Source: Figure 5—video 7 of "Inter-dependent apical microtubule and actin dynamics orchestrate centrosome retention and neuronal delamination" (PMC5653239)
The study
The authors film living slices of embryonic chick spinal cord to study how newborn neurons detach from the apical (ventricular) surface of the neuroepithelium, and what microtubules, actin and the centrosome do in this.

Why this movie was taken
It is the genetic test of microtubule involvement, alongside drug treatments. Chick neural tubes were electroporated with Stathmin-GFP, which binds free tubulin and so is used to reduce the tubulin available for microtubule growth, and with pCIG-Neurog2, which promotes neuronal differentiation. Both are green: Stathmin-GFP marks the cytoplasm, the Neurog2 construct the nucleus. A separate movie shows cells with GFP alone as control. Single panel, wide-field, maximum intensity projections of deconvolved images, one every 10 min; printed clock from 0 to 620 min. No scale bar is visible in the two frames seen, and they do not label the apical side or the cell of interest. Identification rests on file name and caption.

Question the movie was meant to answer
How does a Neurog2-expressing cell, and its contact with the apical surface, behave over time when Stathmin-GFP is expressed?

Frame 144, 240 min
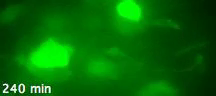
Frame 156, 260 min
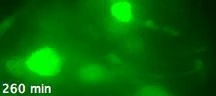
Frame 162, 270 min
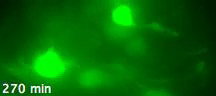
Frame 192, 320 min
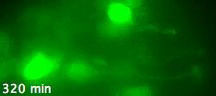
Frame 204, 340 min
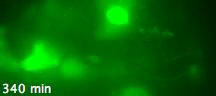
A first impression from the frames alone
A small swelling travels basally while the fibre ends ahead of it hardly move: possible inner piece of a released process, or a cytoplasmic parcel. Frames: a faint swelling appears at about 230-240 min and moves steadily toward the somata until about 350 min, by most of a mother-cell diameter. The oblique strand and bulb on the fibre-end side shift much less. The faint neighbour's soma moves in the same direction by a similar amount. Established: after apical abscission the inner end of the process recoils basally and the outer piece stays. Inference: this could be a retraction bulb of a cell that did release, which would contradict the notes' statement that no split and recoil is seen. It could instead be cytoplasm carried along an intact process, or a small cell drifting with the neighbour. The movement is slow and steady, which argues against elastic recoil. This is the only candidate for release in the movie that would change the answer.

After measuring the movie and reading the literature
Small swelling moves inwards; release not shown
One small spindle-shaped swelling in this slice really does shift away from the inner surface, by about as much as the cell beside it though not step for step, and since no split is seen and a similar body appears in one control film, it does not show that a newborn neuron let go.

The question is whether a newborn neuron in a Stathmin-GFP slice let go of the apical surface. The candidate is one small spindle-shaped swelling between a faint cell and the apical fibre ends: one object in one movie.

Tests that failed or could not be run come first. The swelling cannot be assigned to a cell. Whether labelled process continues to the apical end is unresolved: a faint thread appears at 220-250 min and by eye in the published figure, but against random positions it is not exceptional. Step-by-step co-movement with the neighbour came out negative. No nuclear or membrane marker is available.

What is seen: the swelling is real from 210 to about 360 min. In its first hour it drifts apically, but bulb, soma and upper cell move that way too, so this is mostly shared drift. Measured from the bulb, it does not retreat until 270 min, then retreats about 22 px by 350 min, 9 px of it in one step at 290-300. The reader's direction is right; the onset and steadiness are not.

Its net basal rate over 240-350 min (-15.0 px/h) matches the neighbour soma (-15.6) and exceeds the bulb (-3.6), and the gap to the soma has no significant trend. Yet the gap swings between 14 and 27.5 px, and the 290-300 min step is not shared by the soma. The match is one of net displacement only.

Release is not shown. No split is seen, the marked bulb persists, and the swelling is already about 22 µm (inferred scale) from the bulb when first seen. In the DMSO control the bulb splits and the inner tip accelerates to 35 px per 10 min. Speed alone cannot exclude release, because control tips also creep slowly at first. A similar-looking body occurs in 1 of 3 other movies opened, the DMSO control, beside an intact process; it was followed over three time points without drift correction.

The paper shows the swelling unmarked in Figure 5-figure supplement 3A and follows the bulb; its text reports 3/11 against 10/17 delaminating cells. Passive and stochastic movement of nuclei in such tissue is known (PMC4309187, PMC2791877). I infer an ordinary swelling displaced along with nearby cells (about 60%). Slow hidden withdrawal remains possible (about 15%), with any role of Stathmin untested. The finding does not overturn the paper's reading of this movie.

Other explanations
1. Inner end of a process released earlier or out of plane (about 15%). For: it retreats from the bulb after 270 min, about 22 px by 350, with a 9 px jump at 290-300 that the soma does not share; no label is provable on its apical side after 300 min apart from single higher values (330 min at the 97th percentile). Against: no split seen; first seen already about 87 px (about 22 µm) basal of the bulb, with no retreat for the next hour; DMSO recoil reaches 14, 22, 35 px per 10 min at 260-290 min. Speed is weak evidence, since the same DMSO tip creeps at 1-7 px per 10 min before 260 min and the pEGFP tip moves 0-6 px per 10 min. The early apical move is mostly drift and does not count against release.
2. Parcel of cytoplasm moving along an intact process (about 13%). For: spindle shape, possible thread, steps not shared with the soma. Against: no significant net advance relative to the soma.
3. Separate small cell or debris entering and leaving focus (about 12%). For: brightens at 210-240, fades by 350-370 min, and independent steps. A nucleus cannot be resolved.
4. Bulk drift: accounts for much of the early apical move, but not the later retreat from the bulb; image drift in x at 240-350 min is only about -2 px. The lower edge cell also goes basally (about 156 to 124 px) but is clipped by the frame.

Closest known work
Nearest for release: PMC7252506 (opened, passages), chick neural tube, an Arl13b+ particle at the tip of the withdrawing process goes towards the cell body. Same: small body moving basally. Differs: follows abscission and sits at a process tip; here no split and no proof of a tip.
Nearest for the preferred reading: PMC4309187 (opened, passages), review of basalward nuclear movement after division, including passive movement driven by other cells. Differs: mouse cortex, nuclei and not swellings.
PMC5653239 (source, opened): its controls show split, abscised particle and withdrawing process, none seen here for this swelling.
PMC2791877 (opened, passages): zebrafish retina, stochastic interphase nuclear movement. Differs: species, nuclei.
PMC5945229 (opened, passages): chick prospective neurons stay attached up to 20 h before withdrawing. Differs: no swelling.
PMC7538155: not opened, abstract only.
What is left as new: only one unexplained swelling in one Stathmin movie, with no demonstrated link to Stathmin.

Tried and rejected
My first claim that the swelling moves 'in step' with the soma: rejected, only the net displacement matches.
My use of the early apical movement as evidence against release: withdrawn, it is largely shared drift.
Minimum-cost ridge path: unusable before 300 min, since the visible bulb thread itself scored only 58th-78th percentile. At 300-320 min the bulb thread passed (100th) and the apical paths did not (58th-68th); at 330-360 min they scored 79th-91st with the bulb thread at 95th, so unresolved.
Directional thread contrast looked positive at 220-250 min; the random-position version was inconclusive.
Bright-cell threshold tracking broke at 330-340 min, fitted basal rates discarded; swelling areas of 10-11 px are segmentation failures.

